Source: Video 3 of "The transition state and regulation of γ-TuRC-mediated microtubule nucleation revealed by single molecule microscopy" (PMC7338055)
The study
The authors purify the γ-tubulin ring complex (γ-TuRC), a microtubule nucleator, from Xenopus laevis egg extract, fix it to glass and film microtubule assembly in a cell-free assay, alongside computer simulations and tests of accessory proteins.

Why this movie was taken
It is part of the kinetic measurements in which tubulin concentration is varied while the density of attached γ-TuRC is held constant. Biotinylated γ-TuRC was attached to coated coverslips, then αβ-tubulin from bovine brain (5% Cy5-labelled) was added and imaged by TIRF microscopy at about 33.5 °C. Grey signal is fluorescent tubulin; no separate γ-TuRC colour is shown. Six panels, one per tubulin concentration: top row, left to right, 3.5, 7 and 10.5 µM; bottom row 14, 17.5 and 21 µM. The printed clock runs from 60 to 272 s, about 1 s per frame, with zero being the start of the reaction. Scale bar 10 µm.

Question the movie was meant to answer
How does the appearance of microtubules over time depend on tubulin concentration when the amount of γ-TuRC is constant?

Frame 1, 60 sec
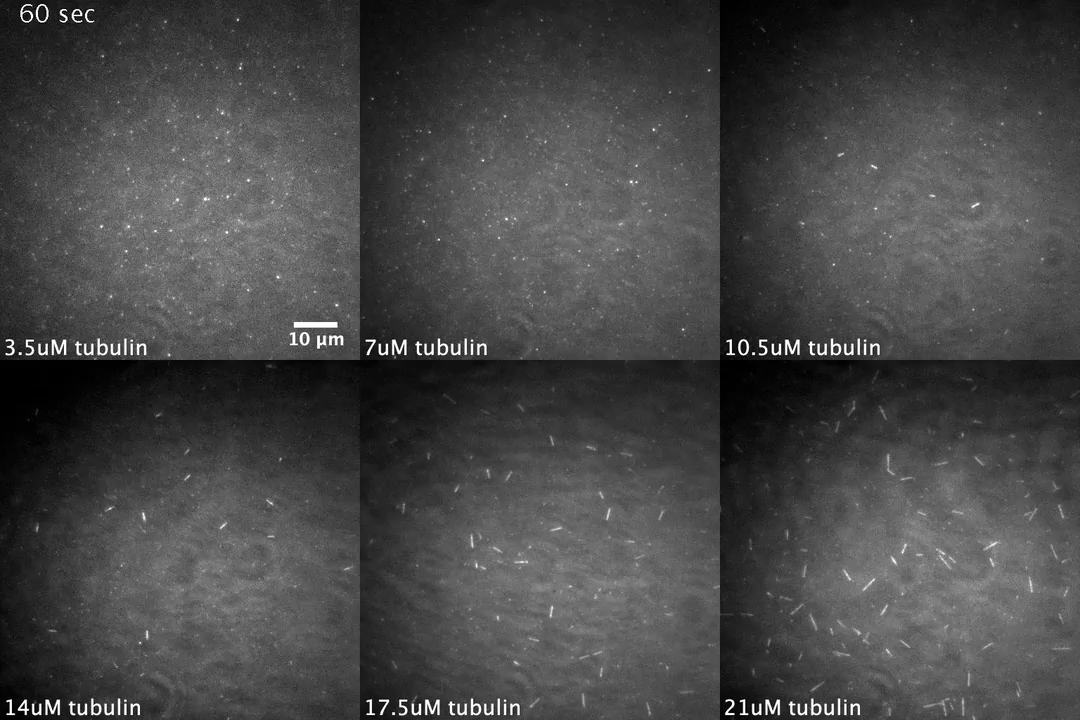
Γ-TuRC, a partly open ring of 14 γ-tubulins that templates a microtubule without quite matching its 13-protofilament lattice, is fixed to the glass here, and αβ-tubulin dimers from solution must assemble on it. From other work, templated nucleation faces a kinetic barrier and is highly cooperative, and γ-TuRC caps the minus end while the plus end elongates (PMC7280788). Because several dimers must be present together, nucleation should rise more steeply than in proportion to tubulin, which this series tests by varying tubulin at constant γ-TuRC density.

One minute into the reaction, the complexes are already sharply separated by tubulin supply. At 3.5 and 7 µM there are only puncta. Similar puncta form on glass without γ-TuRC in the paper's control (Video 4), so most are probably stuck tubulin rather than nucleation sites. A few short microtubules have formed at 10.5 µM, roughly ten at 14 µM, several dozen at 17.5 µM and the most at 21 µM. The longest at 21 µM reach about 4 µm, so some nucleated early and have since elongated, while shorter neighbours probably started later. Their scattered positions and orientations fit independent nucleation at separate sites. Spontaneous assembly should contribute little: that control shows only about one microtubule at 21 µM and none below it even at 90 s.

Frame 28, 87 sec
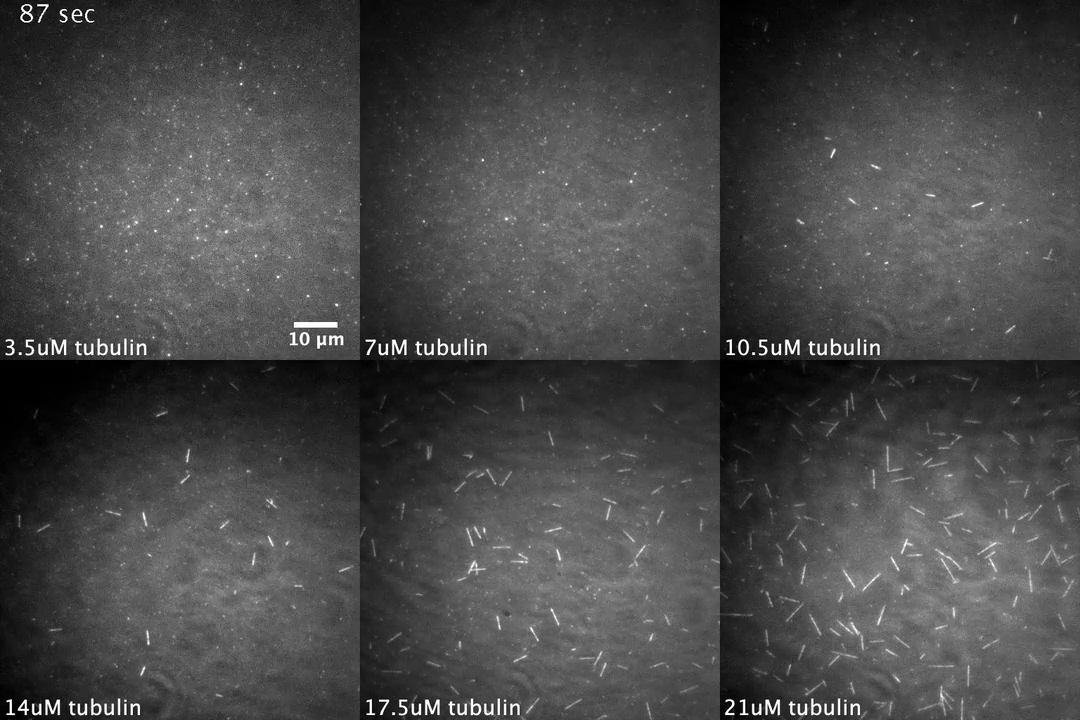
Nucleation continues alongside elongation, so the γ-TuRCs are not firing in one synchronous burst. New short microtubules keep appearing at fresh sites among the older, longer ones. At 21 µM the number roughly doubles to well over a hundred, while the populations at 17.5, 14 and 10.5 µM also grow (about fifteen at 10.5 µM). This staggered timing suggests that each ring waits a random time for enough tubulin to assemble on it, with a shorter average wait when tubulin is abundant.

Once started, microtubules lengthen steadily. Several at 21 µM gain about 1–2 µm and reach roughly 6 µm, whereas those at 10.5 µM add less because dimers reach their ends less often. In the clearest cases one end stays put while the other advances, as expected if γ-TuRC holds the minus end. No clear shortening is visible.

At 3.5 and 7 µM there are still only puncta, so tubulin there probably falls off the ring before passing the nucleation barrier.

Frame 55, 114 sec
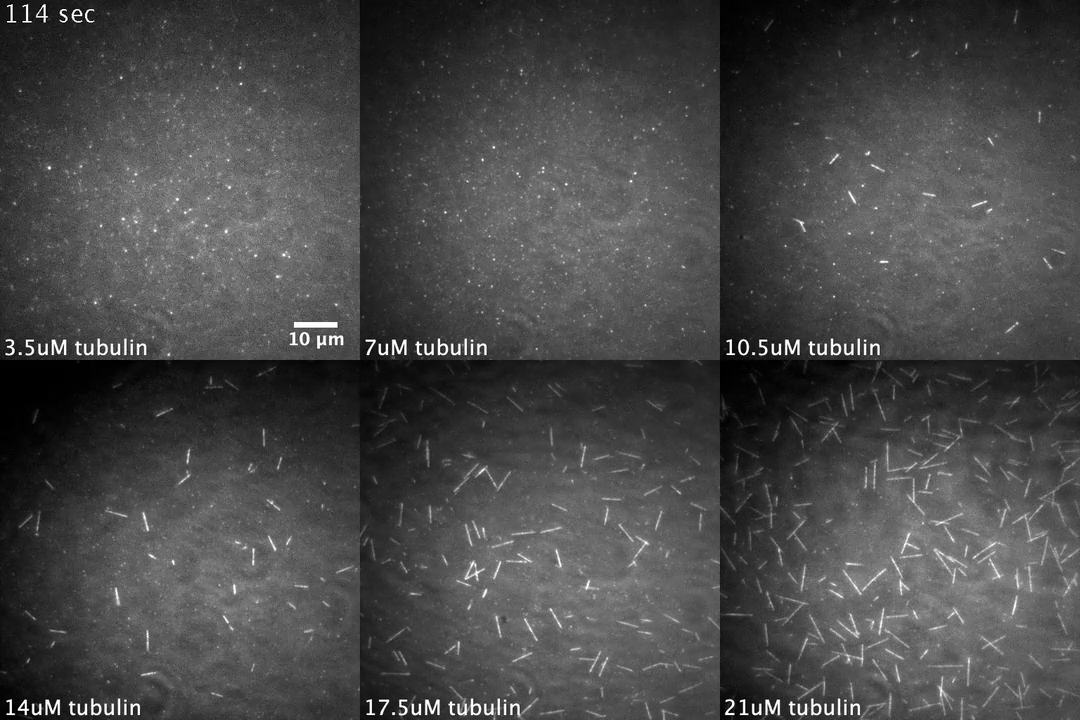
Tubulin supply is acting far more strongly on how often γ-TuRC nucleates than on how fast finished microtubules grow. At 10.5 µM, the rings have produced a little over twenty microtubules. At 21 µM, just twice the tubulin, there are close to two hundred, many of them now crossing: eight to nine times as many. Elongation differs far less, at a median of about 3.6 µm/min at 21 µM, where the longest approach 7 µm, against about 1.5 µm/min at 10.5 µM, where most remain 2–4 µm long. A growing end adds dimers one by one, so a steeper response in number fits several dimers having to assemble on the ring together. Slow growth also delays detection at low tubulin, so counts are not exact rates.

Nucleation has not run out of sites: at 14 µM the population rises to about forty. One microtubule there, between 2 and 3 µm long, blinks out near 90 s, is back in the same place at 92 s, then goes again. Swinging in and out of the thin TIRF layer explains this better than depolymerization. At 3.5 and 7 µM only puncta persist, so the barrier probably remains limiting.

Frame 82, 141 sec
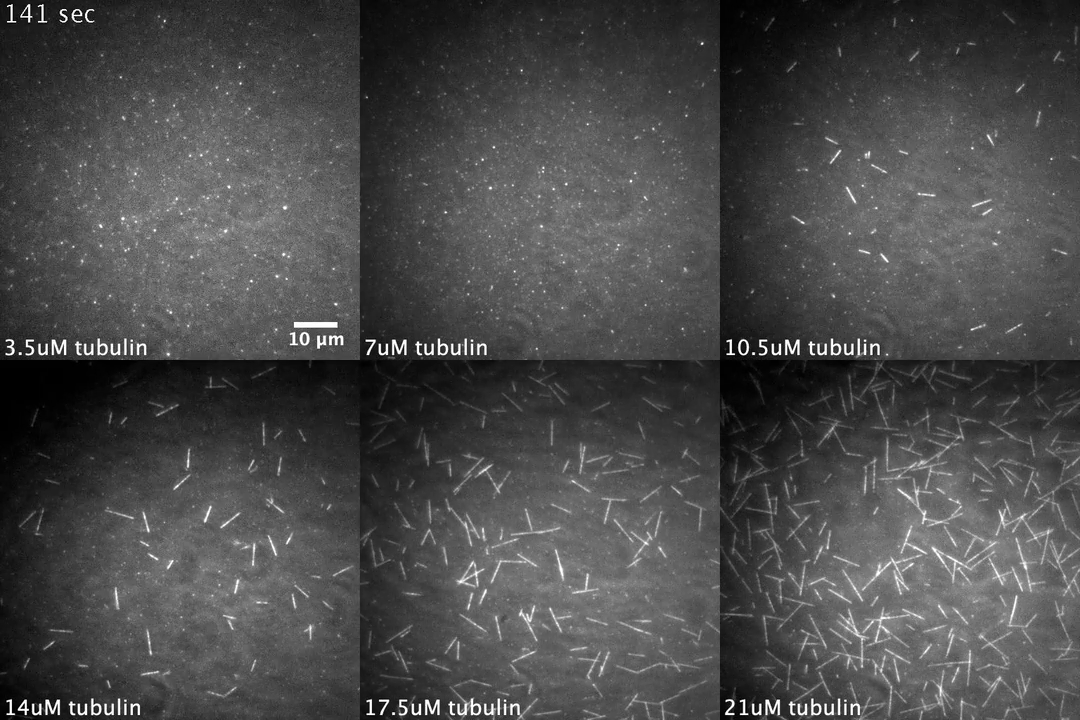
Γ-TuRCs keep producing microtubules without an obvious plateau, so free rings and tubulin probably both remain available. At 21 µM the population exceeds two hundred in a crossing mesh, with well over a hundred at 17.5 µM, about sixty at 14 µM and around thirty at 10.5 µM. Established microtubules also keep lengthening, the longest at 21 µM reaching about 8 µm.

Not every newcomer nucleated when it appeared. At 10.5 µM, a microtubule about 2 µm long shows up within one second at 121 s, blinks once and returns, always extending from a spot that was already there. Its neighbours gain only about 0.7 µm over the whole interval, so it had probably grown while standing above the thin TIRF layer and then swung down on its attachment. At 14 µM, the microtubule lost from view near 93 s is back at 124 s on the same site and nearly twice as long. It had therefore kept growing out of view rather than depolymerizing.

At 7 µM the first polymer is emerging. A rod about 2 µm long sweeps around a fixed point from 130 s, another short one swings at a second site, and a third flashes briefly near 131 s. All three sites held puncta before, so a few puncta do mark nucleation sites even though most stay inert. At 3.5 µM none becomes a filament.

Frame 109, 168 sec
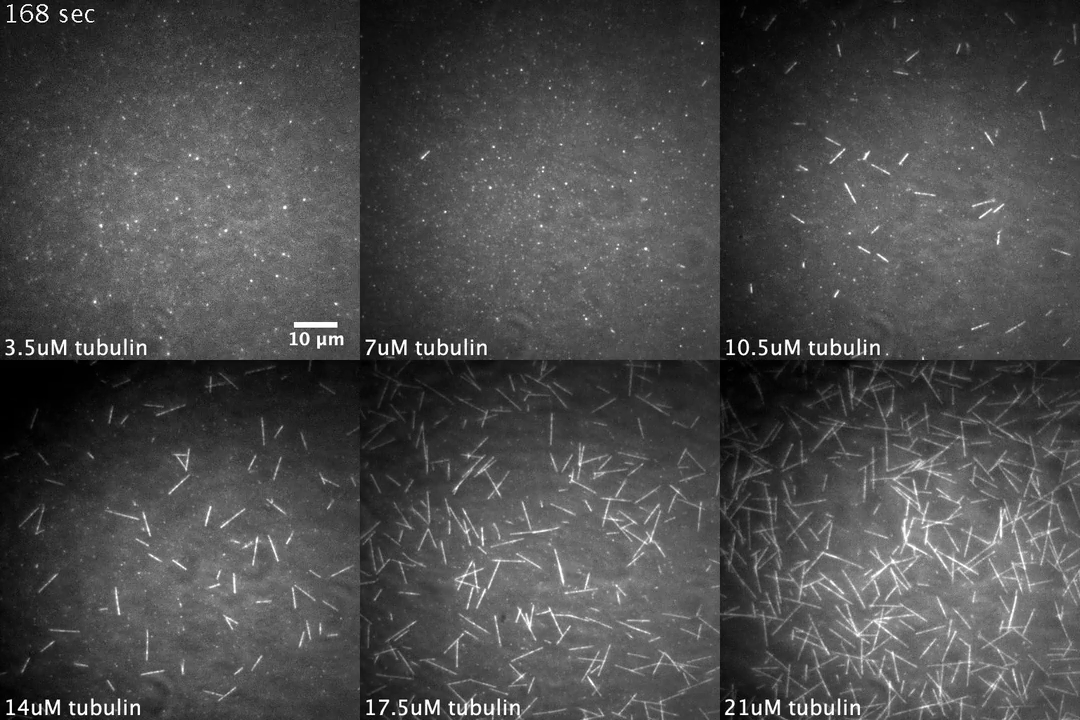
At 7 µM, a handful of sites now carry microtubules, so tubulin can pass the barrier and sustain polymer at this concentration, though rarely. The clearest filament appears between 147 and 151 s already about 2 µm long, too fast for dimer addition, so it probably swung down from above the TIRF layer. It then lengthens slowly to about 2.5 µm with one end fixed. Elsewhere, fixed puncta stretch gradually into rods of a micrometre or less, as expected of local nucleation, and two more rods keep pivoting in and out of view. About six sites are active in all. At 3.5 µM only puncta remain.

At higher concentrations, nucleation and elongation continue. Short newcomers bring 10.5 µM to roughly 40 microtubules and 14 µM to around 70, and 17.5 µM also fills in. One microtubule at 10.5 µM blinks on and off between 157 and 170 s, returning each time at a slightly different angle about the same end, which fits attachment at a single point. At 21 µM filaments now overlap so heavily that counting would underestimate new arrivals, so any apparent slowing there could be crowding rather than exhaustion of γ-TuRC sites.

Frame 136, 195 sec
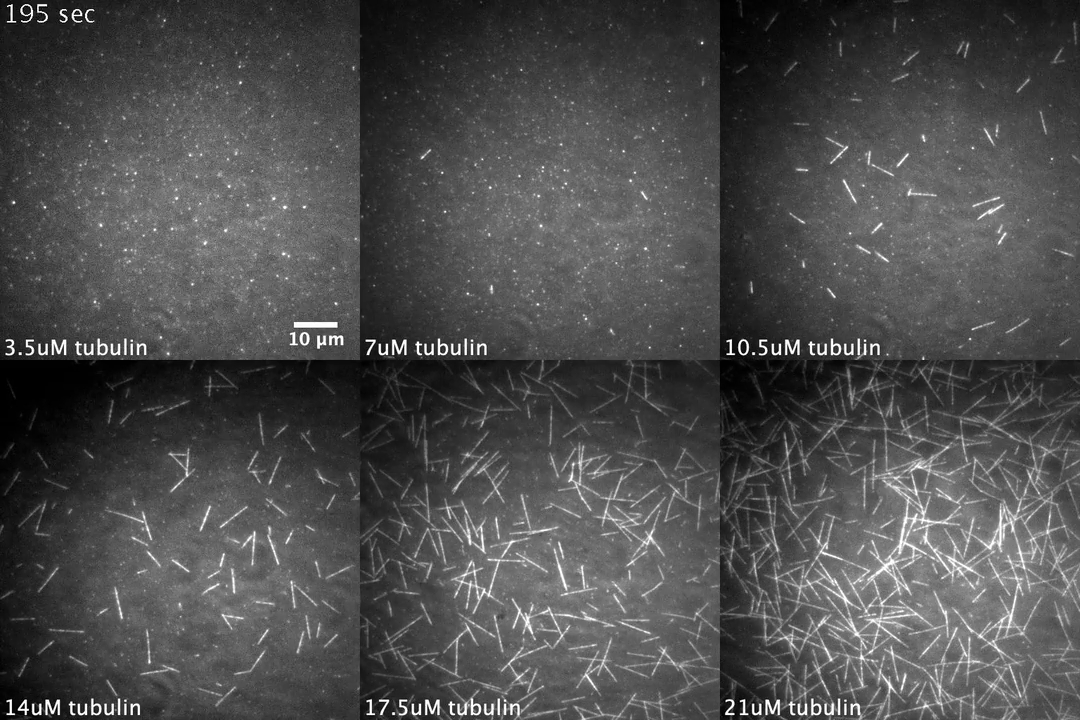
At 7 µM, γ-TuRC-coated glass still carries about six microtubules, each growing from its own fixed site. The longest adds only about half a micrometre over the interval, consistent with slow dimer addition to one end. Two short ones lengthen steadily where they began as puncta, which favours nucleation at the glass over landing from solution. Others swing around a fixed end and fade in and out of the TIRF layer, so any single frame shows fewer than exist. At 3.5 µM there are still only puncta.

Doubling tubulin from 7 to 14 µM raises the population roughly fourteenfold, to about 85. That is near a fourth-power response, as if around four dimers must gather before a nucleus is stable, though these are standing counts of few events, not rates.

At 10.5 µM, with about 45 microtubules, one short microtubule drops from view for several seconds at a time and returns about the same end, then stays down from about 187 s, supporting a point attachment. At 17.5 and 21 µM, microtubules keep lengthening and short newcomers still appear in the gaps, so the supply of sites and tubulin does not look spent.

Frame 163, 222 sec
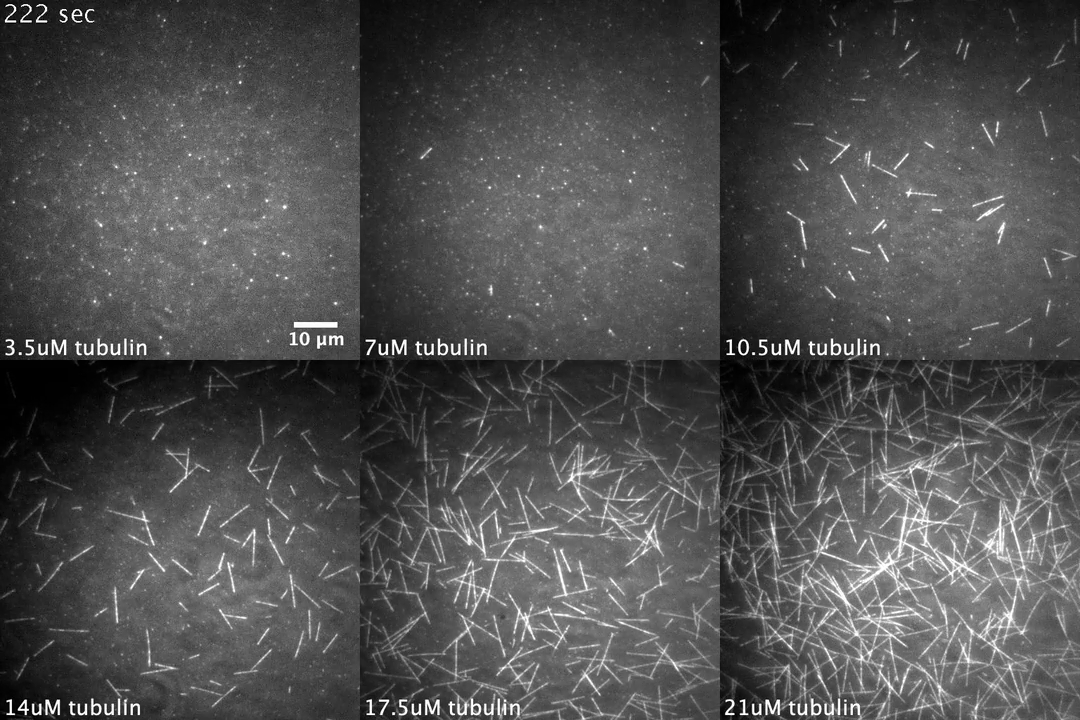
At 7 µM, sparse polymer stays attached even where it seems to come and go. One filament shrinks to a spot by 222 s, but it had been sweeping back and forth around that spot for over a minute and is again partly visible at 225 s, so it probably tilted out of the TIRF layer. Another, which had been sweeping around its own site, now lies flat at about 2–3 µm, and one near the field edge becomes clearer as it grows and settles. The same half-dozen sites therefore persist, without a clear loss.

At 10.5 µM, short newcomers raise the population to about 55. Beside an existing microtubule, another more than 5 µm long appears within a second at 208 s, wobbles about its fixed end and stays. Its neighbours add only about 1.5 µm in a whole minute, so it probably swung down already grown.

From 14 to 21 µM, nucleation continues and established microtubules lengthen, the longest at 21 µM reaching about 10 µm. At 3.5 µM only puncta remain, even after nearly four minutes.

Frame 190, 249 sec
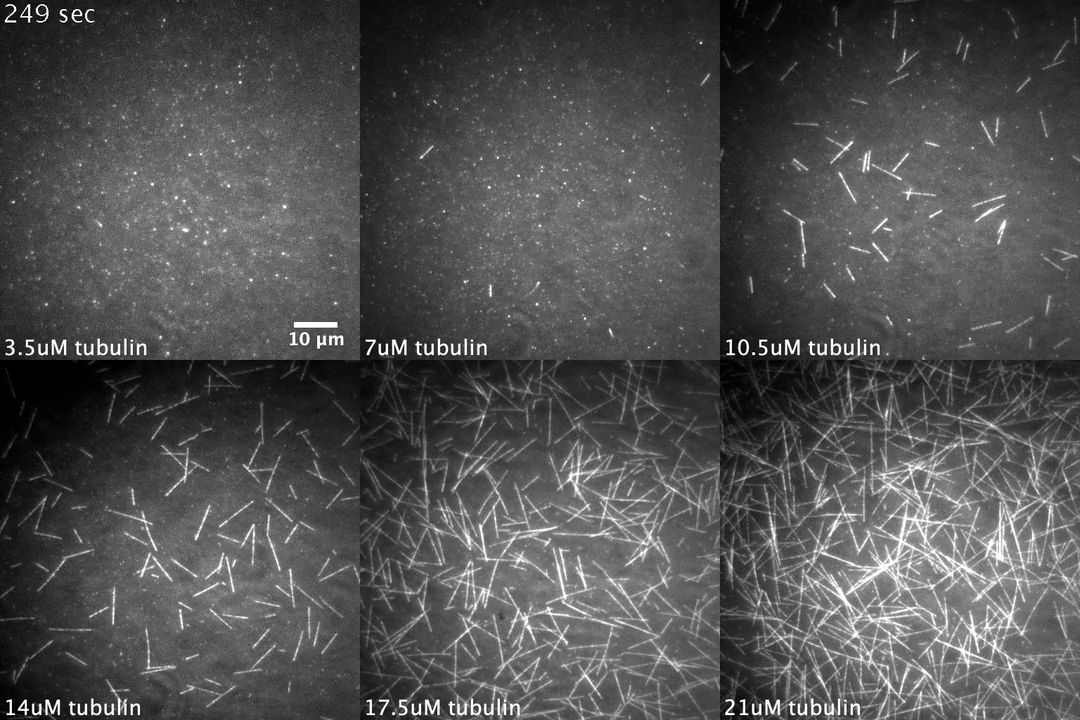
At 7 µM, tubulin still supports only a handful of microtubules, and their apparent turnover is mostly motion. Two filaments swing about fixed points: one blurs into two angles at 249 s, and the other fades to its anchoring spot and returns more than once. A faint, curved streak sweeps out from a spot at 249 s and is gone in the next frame, so it is a passing filament, not a lasting newcomer. Real additions are slow: at one site a punctum lengthens into a short rod from about 231 s, while settled filaments add roughly half a micrometre.

At 10.5 µM, a microtubule about 5 µm long is fully visible for only two seconds, at 240–241 s. It then shortens to a stub at one fixed end, vanishes, and shows the stub again at 245–247 s. Such fast, repeated appearance fits a tethered microtubule tilting through the TIRF layer better than disassembly and regrowth. Most other filaments there, about sixty, keep their places.

At 14 µM, now over a hundred, elongation is modest and a few short newcomers appear. At 17.5 and 21 µM, microtubules continue to lengthen and overlap, hiding any slowing of nucleation. At 3.5 µM there are still only puncta, so no successful assembly is detectable.

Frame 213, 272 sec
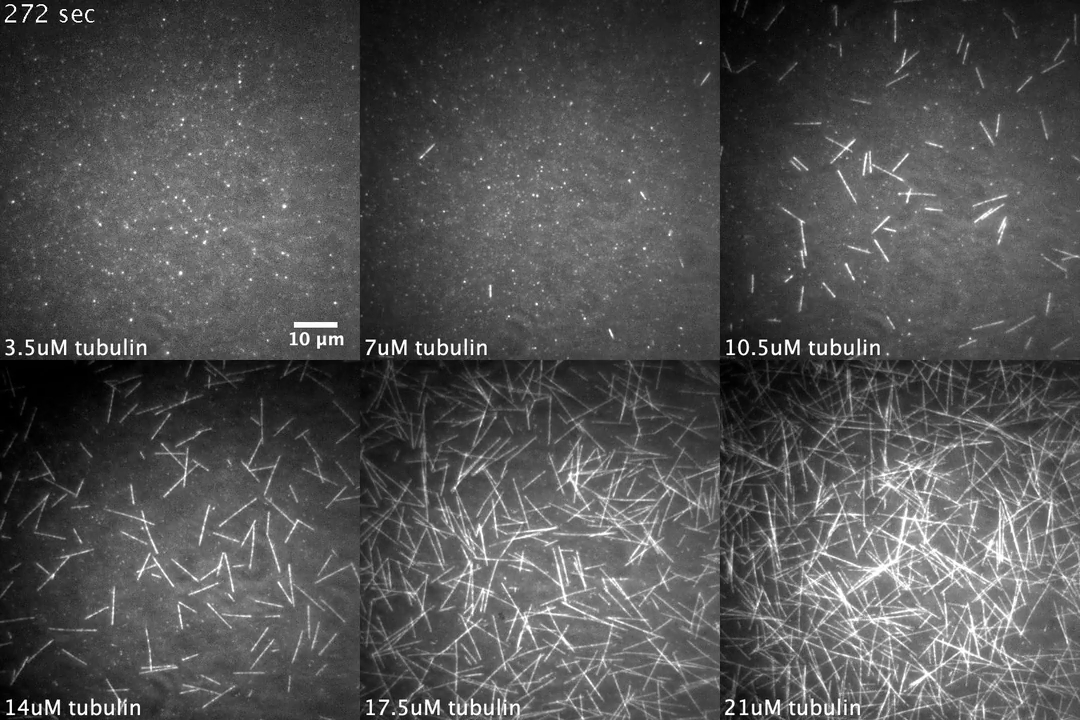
Tubulin supply still sets how often polymer forms on the γ-TuRC-coated glass. By 272 s, 7 µM supports only about eight microtubules, 10.5 µM between sixty and seventy, and 14 µM about 120, while 17.5 and 21 µM carry dense, overlapping populations. The roughly fifteenfold step from 7 to 14 µM again fits about four dimers gathering before assembly becomes stable. That exponent remains rough: for human γ-TuRC it was 6.7 (PMC7280788). On glass without γ-TuRC (Video 4), about the same time leaves none at 7 and 10.5 µM and a few at 14 µM, but some 25 at 17.5 µM and more than 80 at 21 µM. Nearly all the polymer up to 14 µM here should therefore depend on γ-TuRC, while the densest fields may include some spontaneous microtubules.

At 10.5 µM, the tethered microtubule glimpsed near 240 s swings back down on the same site at 262 s. It is now 5–6 µm long, changes angle by 268 s and stays in view, which again points to a flexible attachment at one end. At 7 µM, one filament settles flat at about 255 s while older ones keep their places.

At 3.5 µM, puncta never become filaments. Preformed seeds do elongate at this concentration (Video 5), so successful nucleation is probably too rare to detect, rather than polymer too unstable to persist.

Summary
Γ-TuRC templates a microtubule when enough tubulin dimers assemble on its ring together; dimers then add to the free plus end. At 60 s, short microtubules were present only at 10.5 µM and above, most at 21 µM. By 114 s there were a little over 20 at 10.5 µM and close to 200 at 21 µM. Newcomers kept appearing beside older, longer filaments, so nucleation was staggered, not one burst. One end advanced while the other stayed nearly still, fitting a γ-TuRC-held minus end. The growing end moved at about 1.0, 1.5, 2.2, 2.8 and 3.6 µm/min from 7 to 21 µM.

At 7 µM the first rods pivoted on fixed sites from about 130 s; some six sites were active by 168 s and about eight at 272 s. Several began as puncta that lengthened in place. Filaments that seemed to vanish had mostly swung out of the TIRF layer, and the tracked ones returned. At 3.5 µM only puncta appeared. From about 168 s, overlap at 21 µM, and later at 17.5 µM, hid any slowing.

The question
With γ-TuRC density constant, microtubules appear sooner and far more often as tubulin rises. The 114 s frame shows this best: doubling tubulin from 10.5 to 21 µM gives eight to nine times as many microtubules but only about 2.4 times the growth speed. From 7 to 14 µM the 272 s counts differ about fifteenfold. Together these suggest that roughly three to four dimers must gather cooperatively; a rate fit for human γ-TuRC gave a steeper exponent of 6.7 (PMC7280788).

The movie answers the qualitative question clearly, but the mechanism only partly. My counts are rough standing populations, slow growth delays detection, and microtubules tilted above the surface are missed. In the paper's γ-TuRC-free titration (Video 4), spontaneous microtubules were absent at 7 and 10.5 µM and few at 14 µM, but reached more than 80 at 21 µM by about 270 s. The lower concentrations therefore report γ-TuRC most cleanly.

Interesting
1. Tubulin at 7 µM elongates microtubules but seldom starts one. The barrier lies in nucleation, not polymer stability, because preformed seeds grow at both 7 and 3.5 µM (Video 5) and XMAP215 lets γ-TuRC make microtubules even at 3.5 µM (Video 7). I am confident of this. The γTuNA domain raised γ-TuRC output about twenty-five-fold at 7 µM in later work (PMC9859039); testing it at 3.5 µM would show whether activating the ring itself can lower the barrier further.

2. Microtubules at 7, 10.5 and 14 µM swing around one fixed end, appear within a second already several micrometres long, and disappear and return. One at 14 µM was nearly twice as long when it came back about 30 s later, so it grew while out of view. I am confident about the pivoting, and fairly confident that γ-TuRC is the pivot, since labelled γ-TuRC sits at microtubule ends in Video 2. Imaging at greater depth would give true start times for these hidden microtubules.

3. No convincing loss or depolymerization is visible within these four minutes. Human γ-TuRC likewise kept its microtubules for 20 min (PMC7280788). Rings may therefore be used once and then stay occupied, but this movie cannot show that. Washing out tubulin to depolymerize the microtubules, then adding it back with labelled γ-TuRC, would test whether a ring can nucleate again.

